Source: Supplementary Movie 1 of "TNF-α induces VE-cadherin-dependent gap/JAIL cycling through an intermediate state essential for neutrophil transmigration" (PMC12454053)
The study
The authors treat confluent monolayers of primary human umbilical vein endothelial cells (HUVEC) with the inflammatory cytokine TNF-α, and study cell shape, cell junctions, barrier function and the passage of neutrophils. VE-cadherin is an adhesion protein of endothelial junctions; they raise its level with an adenovirus carrying VE-cadherin-EGFP.

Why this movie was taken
To compare two monolayers after TNF-α (50 ng/ml). Left panel: control HUVEC. Right panel: HUVEC overexpressing VE-cadherin-EGFP. Both panels are labelled as TNF-α-stimulated. The images are phase-contrast time-lapse, in grey, so no fluorescent marker is shown. Density is about 100,000 cells per square cm. The printed clock is in hh:mm and reads 06:00 at the end; the imaging interval is not known. The 20 frames/sec label appears to be playback speed. Scale bars 60 µm. Yellow (left) and red (right) asterisks mark some cells; their meaning is not stated. The file opens with a title card, which is not data.

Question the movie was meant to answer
What do the cells in each monolayer do over the hours of TNF-α treatment, and do the two panels differ?

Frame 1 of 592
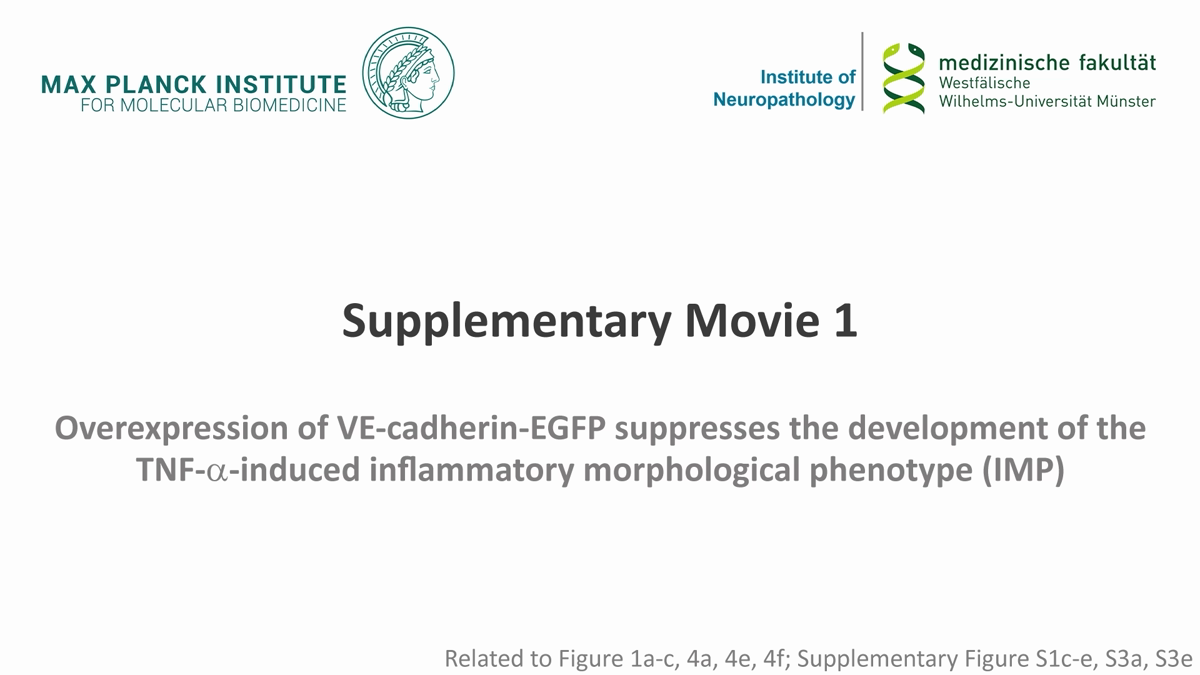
The endothelium filmed here is a single sheet of HUVEC, the cells that line the umbilical vein, and its barrier depends on how tightly neighbours hold each other. VE-cadherin molecules on adjoining cells bind one another across the junction, and catenins tie their tails to cortical actin, so adhesion and actomyosin tension set cell shape together. In other work, confluent HUVEC form a polygonal, cobblestone-like layer. TNF-α, acting mainly through TNFR1, switches on NF-κB and adhesion molecules such as ICAM-1 within hours, and also alters Rho-family signalling and actin; cells commonly elongate and their junctions become less continuous, which can loosen the barrier and help leukocytes cross.

The experiment asks whether extra VE-cadherin, delivered as an EGFP fusion, changes that response. If the amount of VE-cadherin is limiting, perhaps because elongating cells must spread a fixed pool over longer borders, the overexpressing cells should keep their shape better. Stronger coupling to actin could give the same result.

The state of either monolayer cannot yet be judged, because this frame is only a title card and shows no cells. Its statement that VE-cadherin-EGFP suppresses an "inflammatory morphological phenotype" is the authors' conclusion, to be tested against the coming frames.

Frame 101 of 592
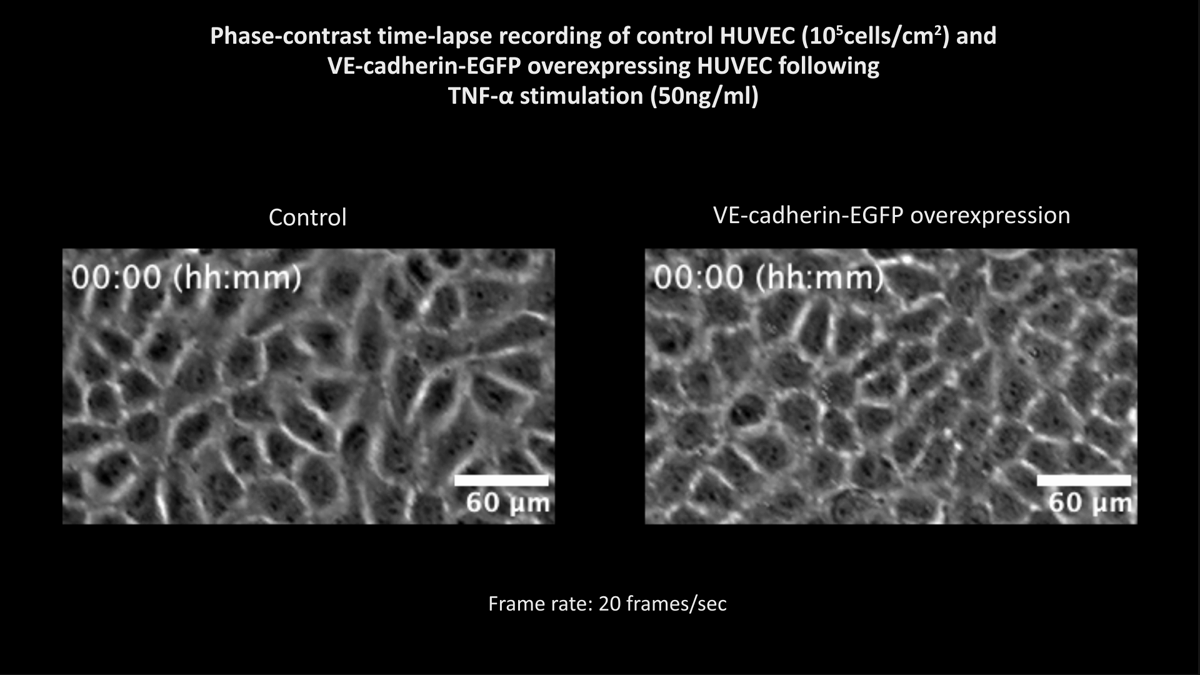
At the clock's zero, both endothelial sheets are confluent, with cells meeting along most borders and no obvious gaps, so this frame is the baseline for the TNF-α response. VE-cadherin adhesion and cortical actomyosin tension probably balance to hold these mostly polygonal shapes. If zero marks TNF-α addition, NF-κB-driven protein synthesis has had no time to remodel them.

The two baselines are not identical. Control cells already include several tapered or elongated ones, especially on the right of that sheet, whereas the VE-cadherin-EGFP cells are more uniformly compact. The extra cadherin may already be strengthening cohesion, but local packing or field choice could also explain this. Each sheet should therefore be judged by its change from its own start.

The bright borders reflect phase halos and cell thickness rather than VE-cadherin amount, so junction continuity at the molecular level cannot be read here.

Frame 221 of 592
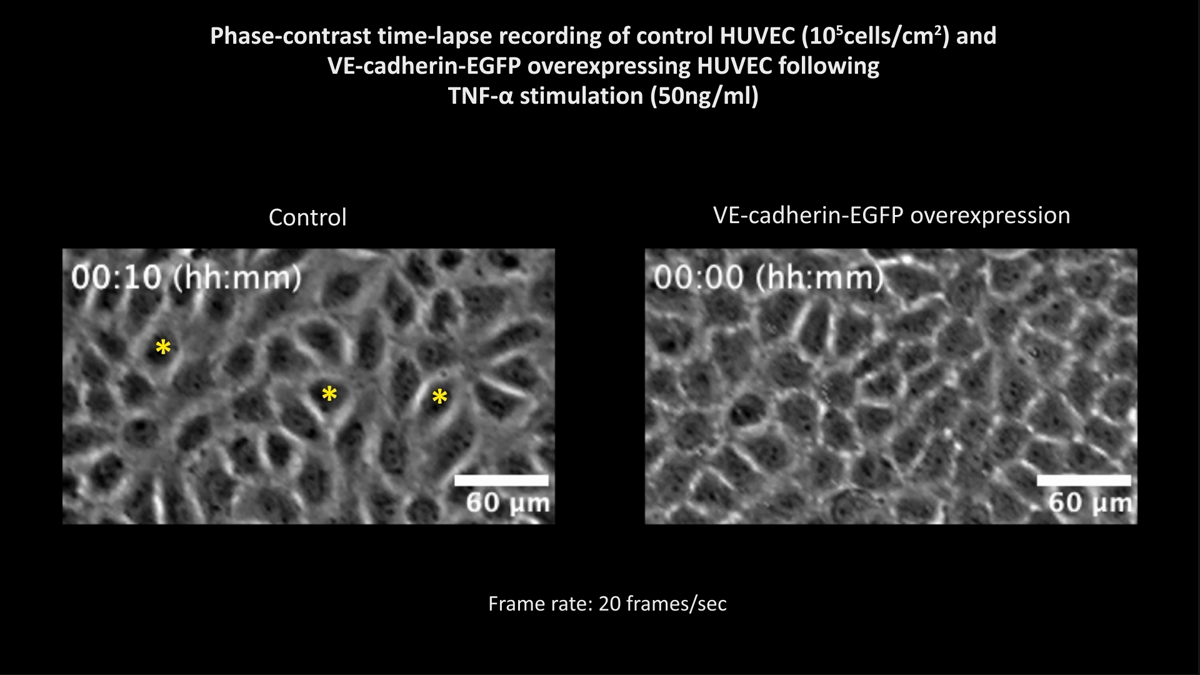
Within ten minutes the control endothelium changes modestly without rearranging, mostly in the first five. Almost every cell keeps its neighbours, but the dark cell bodies look smaller and more compact, by roughly 5 to 10% in area, with wider grey zones between them and fewer crisp borders. The marked cell toward the right loses part of its tapered end but stays a tilted oval.

If clock zero is TNF-α addition, this is too fast for NF-κB-driven protein synthesis. A quicker route is possible: Rho/ROCK-driven myosin contraction could draw in and thicken the cell centre while the edges stay attached. The grey zones are therefore probably thin, flattened cell margins rather than gaps, though phase contrast cannot prove it. A change this small could equally come from a focus shift, and handling or medium change could also provoke contraction.

The VE-cadherin-EGFP sheet is still held at 00:00, so its unchanged shape says nothing yet about protection by extra cadherin.

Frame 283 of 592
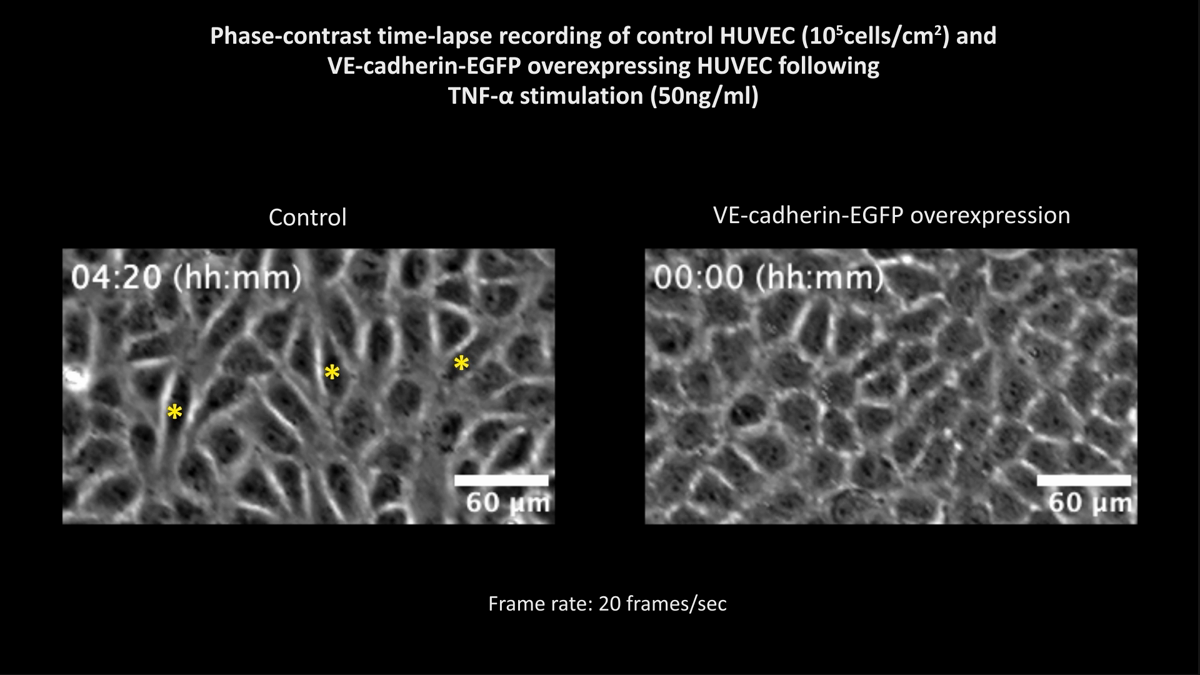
Over four hours the control endothelium passes through two stages, first compacting and then elongating as its cells slide past one another. By about 00:50 many cells look broad and flat again, so the ten-minute compaction was transient. Between about 01:25 and 02:15 they thicken into dark ovals and polygons with strong halos, and the share longer than twice their width dips to about a fifth. After that many cells become spindles, some in parallel groups, and by 04:20 more than a third are elongated. The left and middle marked cells narrow most clearly after about three hours.

This gradual pace allows for NF-κB-driven gene expression alongside Rho-family remodelling of actin. In HUVEC fixed after 20 hours of TNF-α, stress fibres run along the long axis of elongated cells (PMC2845098); the same is probable here. Until about 01:50 the left and right marked cells move the same way; the right one then turns back, and from about 02:50 the left moves opposite to the other two. So this is migration within the sheet, not stage drift. Junctions must be released and remade, yet no clear gap opens.

A bright round body crosses the lower part of the sheet at about 3 µm per minute around 02:10 to 03:00. That is far faster than the endothelial cells, so it is probably a loose cell on top. The VE-cadherin-EGFP sheet remains held at 00:00.

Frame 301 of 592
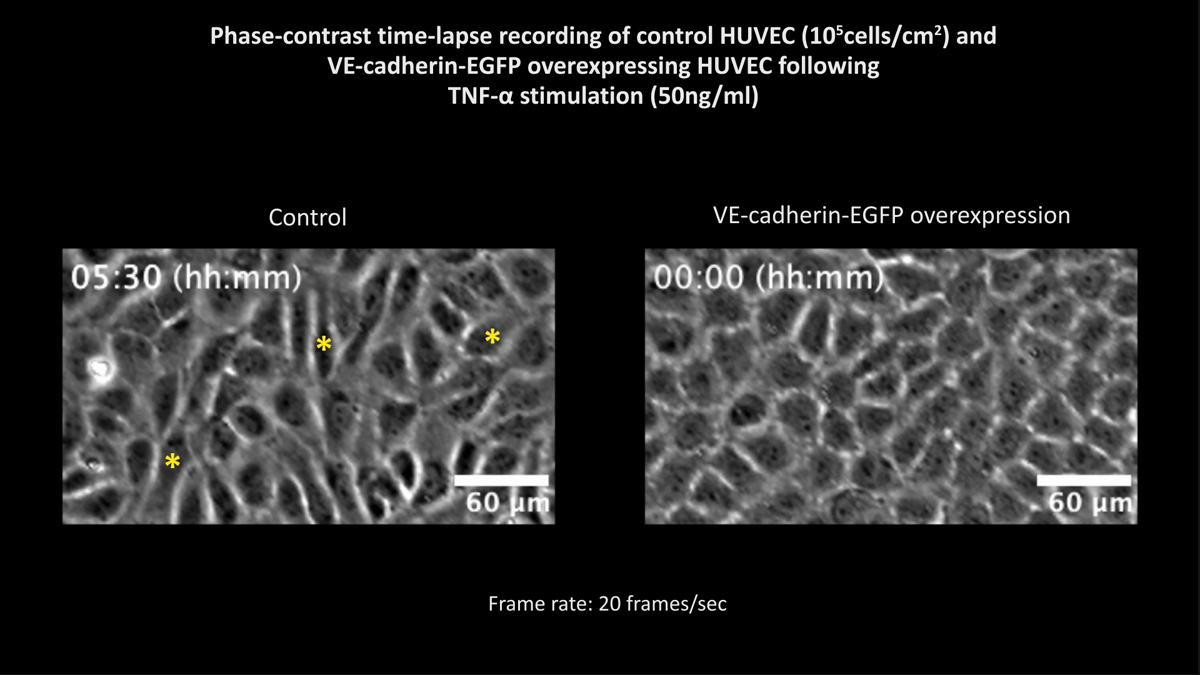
The control endothelium keeps remodelling as a moving, crowded sheet. Over 70 minutes the marked cells shift by roughly 20 to 30 µm, the left one still opposite to the other two, which supports migration within the sheet over drift. Such sliding requires VE-cadherin contacts to be released and rebuilt, probably while Rac-driven protrusions advance one end and actomyosin retracts the other.

Elongation is uneven and perhaps reversible. The middle marked cell becomes a thin spindle within a parallel bundle, whereas the left one is a sharp spindle until about 05:00, then looks shorter, blunter and less defined, as if retracting or sliding under neighbours. The right one fades into a flat grey area from about 04:50 to 05:20 and shows a compact dark body again by 05:30, so it probably spreads and thickens again. Left of centre, a bright edge appears beside a polygonal cell around 05:05 and fades by 05:30 as that cell becomes oval, suggesting local edge retraction; a brief small gap cannot be excluded. The bright round cell at the left stays round, undivided and of similar size while it shifts about 15 µm inward, so it is more likely a loose or detached cell resting on the sheet than one dividing.

The VE-cadherin-EGFP sheet is still held at 00:00.

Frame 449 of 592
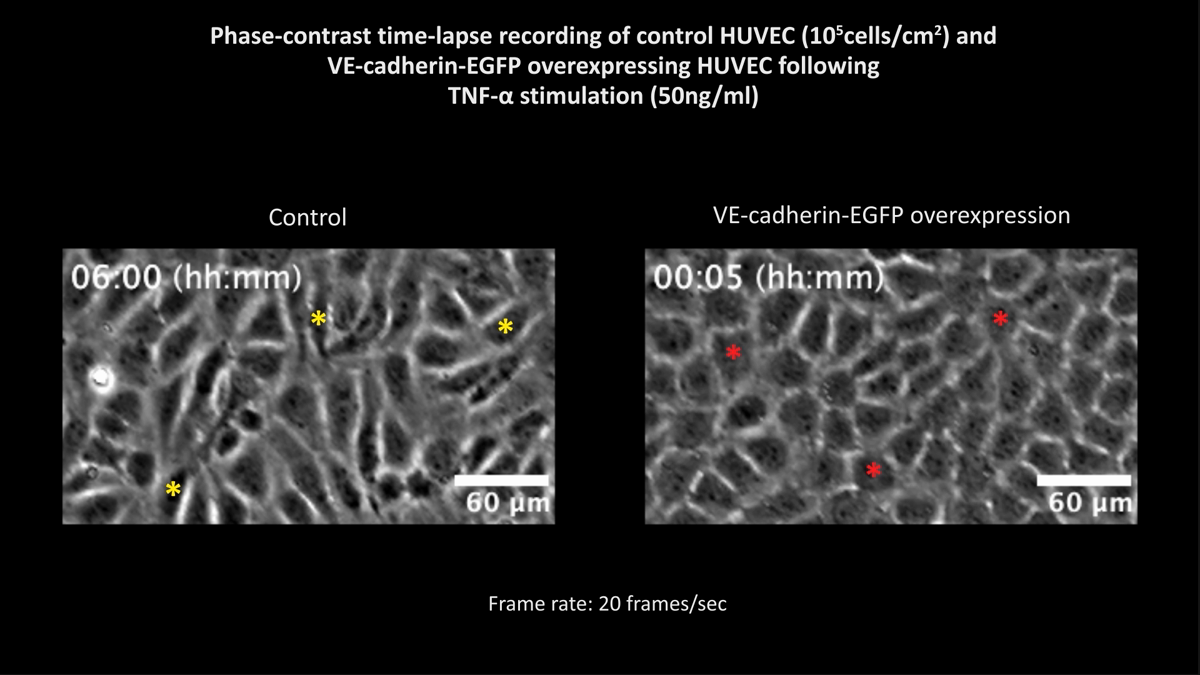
By its 06:00 endpoint, the control endothelium has become a mosaic of spindles, triangles and a few very compact cells; about four in ten cell bodies are now longer than twice their width. The last 25 minutes are not shown, since the clock steps from 05:35 straight to 06:00. Across that step the marked cells are displaced by about 9 to 16 µm, the left one still opposite to the middle one, so neighbours are still sliding past each other. Left of centre, two adjacent ovals, one already darkening at 05:35, are small dark bodies at 06:00. Near the lower edge, two other compact cells now have spiky outlines, as if actomyosin were pulling them inward while adhesions held at points. This is probably local contraction, though early cell death or rounding for division is possible. Grey, apparently thin cytoplasm still fills most spaces; no clear gap is visible.

The VE-cadherin-EGFP sheet has now started. By 00:05 its cells keep their neighbours and polygonal shapes, but their borders look softer and grey margins wider, resembling the control's early change, without a measurable shrinkage of the cell bodies. That favours a shared handling, focus or fast contractile effect, not one blocked by extra cadherin. Five minutes cannot test protection against later elongation.

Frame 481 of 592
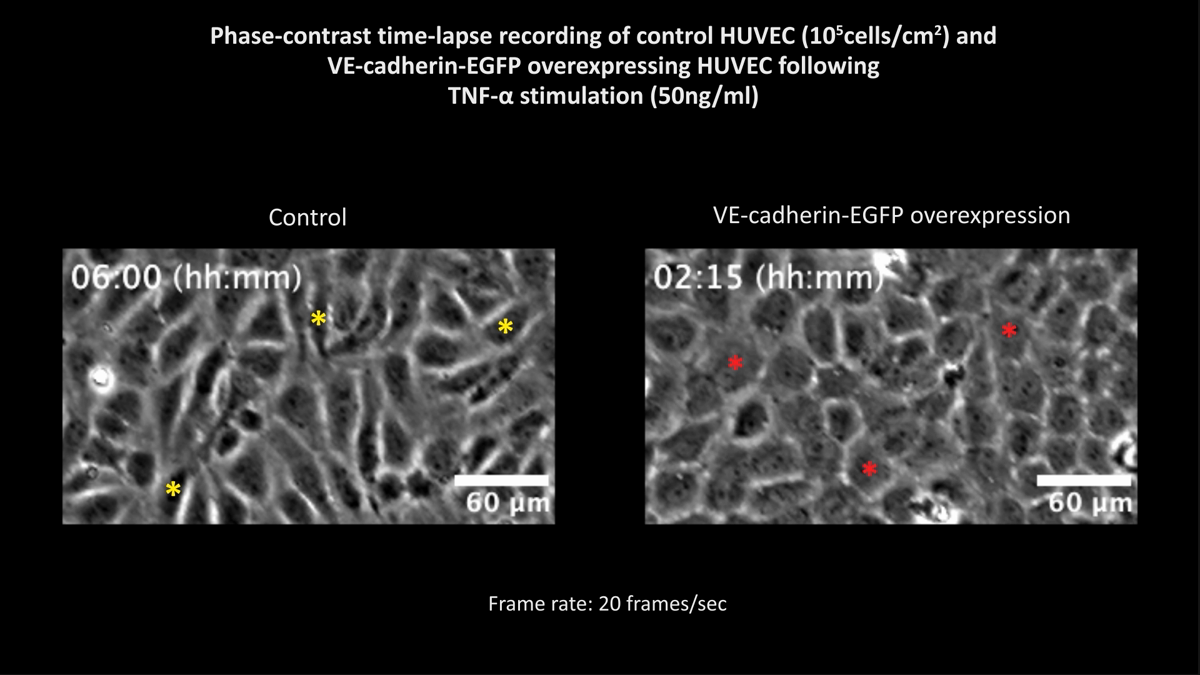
The VE-cadherin-EGFP endothelium holds together as a mostly polygonal sheet through 02:15, with little neighbour exchange. Its early softening passes: by about an hour the cells look broader and flatter, as the control did by 00:50, and only about one in twenty is longer than twice its width. The marked cells shift only about 3 to 10 µm over 130 minutes. That is less than the roughly 8 to 15 µm the control's marked cells moved over the same clock hours, but the difference is still modest. Extra cadherin, coupled through catenins to cortical actin, may slow junction release and sliding. However, the control narrowed most clearly only after about three hours, so protection remains unproven.

The sheet is not static. Right of centre, a dark, ragged body with a bright rim appears between 00:05 and 00:10, and its dark core shrinks to roughly half its width by 02:15. This is probably a dying cell rounding up and being extruded, though debris landing on top is possible given the sudden appearance. Nearby cells keep the area covered, and one beside it tapers, perhaps stretching toward the site. Similar bright bodies at the lower and right edges from about 00:35 may be dying cells too; viral or TNF-α toxicity cannot be separated.

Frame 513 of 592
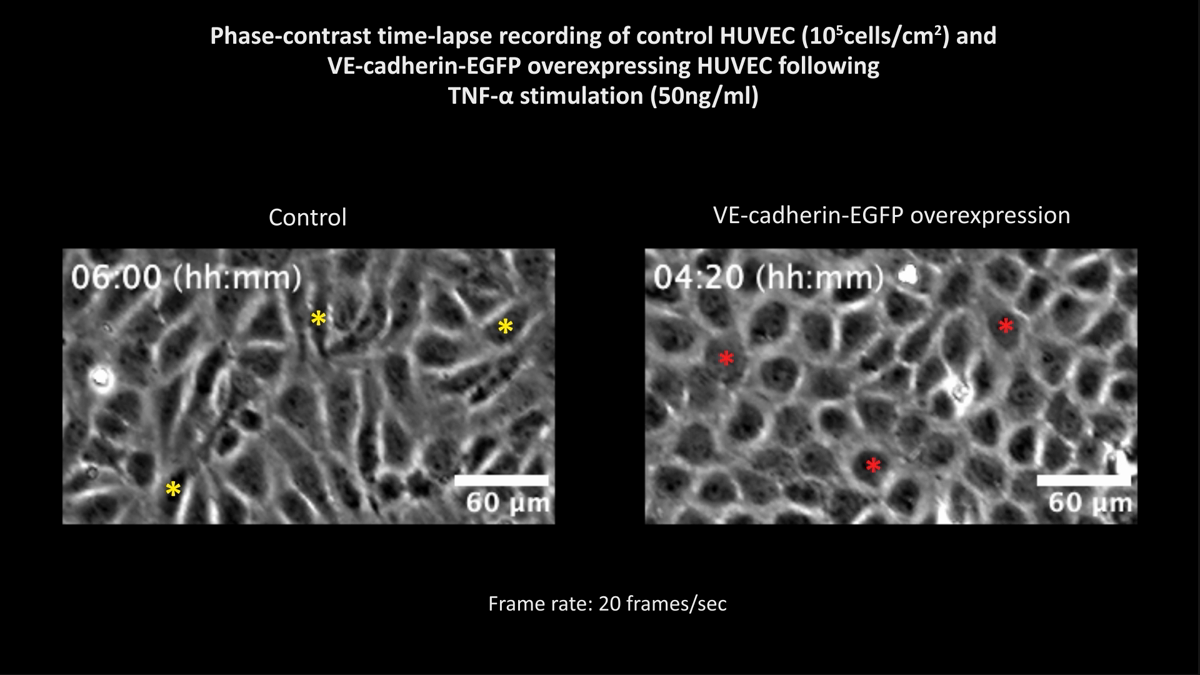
The VE-cadherin-EGFP endothelium now passes the time when the control narrowed most, and most of its cells round up rather than elongate. From about 02:35 to 03:20, broad, flat cells become dark ovals or polygons with brighter halos and wider grey margins, and they stay so through 04:20. The control showed a very similar change about an hour earlier, between 01:25 and 02:15, so this thickening is probably a shared step and not itself an effect of extra cadherin. Actomyosin may be drawing each cell inward fairly evenly while thin margins remain attached, though a focus change could add to the halos.

What differs is the sequel: at 03:00 to 04:20 only about one in ten of these cells is longer than twice its width, against about a third in the control at the same hours. The marked cells move only about 3 to 7 µm in 125 minutes, so neighbours still slide little. This strengthens the case that extra cadherin limits or delays elongation and migration, but starting shape and viral effects remain possible causes.

Around 02:35, borders radiate from the remnant of the probable dying cell, and some neighbours later taper toward it, consistent with pulling during extrusion. By 03:00 the remnant is a bright, irregular body, which enlarges until about 04:20. No clear gap opens there.

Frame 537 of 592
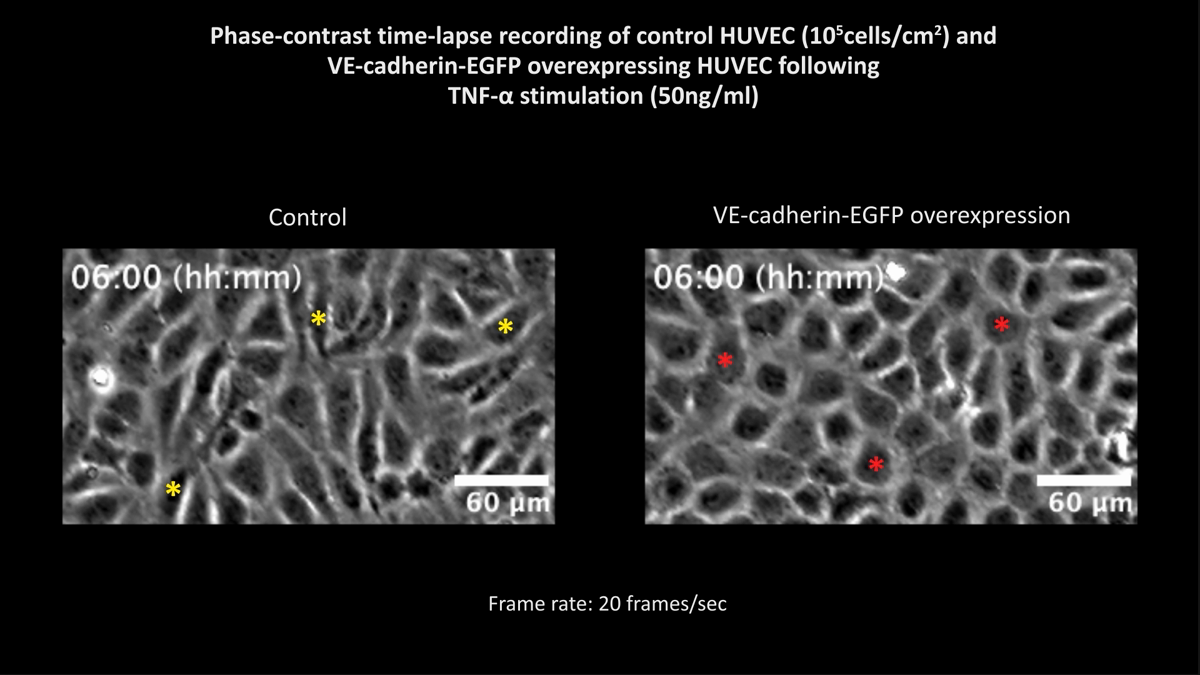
At the matched 06:00 endpoint, the VE-cadherin-EGFP endothelium is still mostly rounded and polygonal, while the control ended as a mosaic with many spindles. Its marked cells shift only about 1 to 3 µm over these 100 minutes, and most neighbours stay together. Extra cadherin may keep junctions coupled to cortical actin, so tension is shared around each cell instead of along one axis. In other HUVEC work, VE-cadherin-EGFP overexpression also blocked elongation and slowed migration after scratching, compared with EGFP alone (PMC5738342).

The protection is not complete. The share of cells longer than twice their width rises from about one in ten at 04:20 to about one in five or four, against more than four in ten in the control, so elongation may be partly delayed as well as reduced. The narrow cells lie mainly right of centre and toward the upper right. Some of this may be local repair: the probable dying cell's bright body shrinks to thin, irregular bright seams around a small remnant, mostly by 05:10, with narrow neighbours converging there and no clear gap. This fits extrusion and closure, though the body's loss itself is not seen.

The panels differ in shape and movement, but starting shape also differed. Without untreated or control-virus sheets, neither TNF-α nor cadherin can be isolated as the cause, and barrier function is not measured.

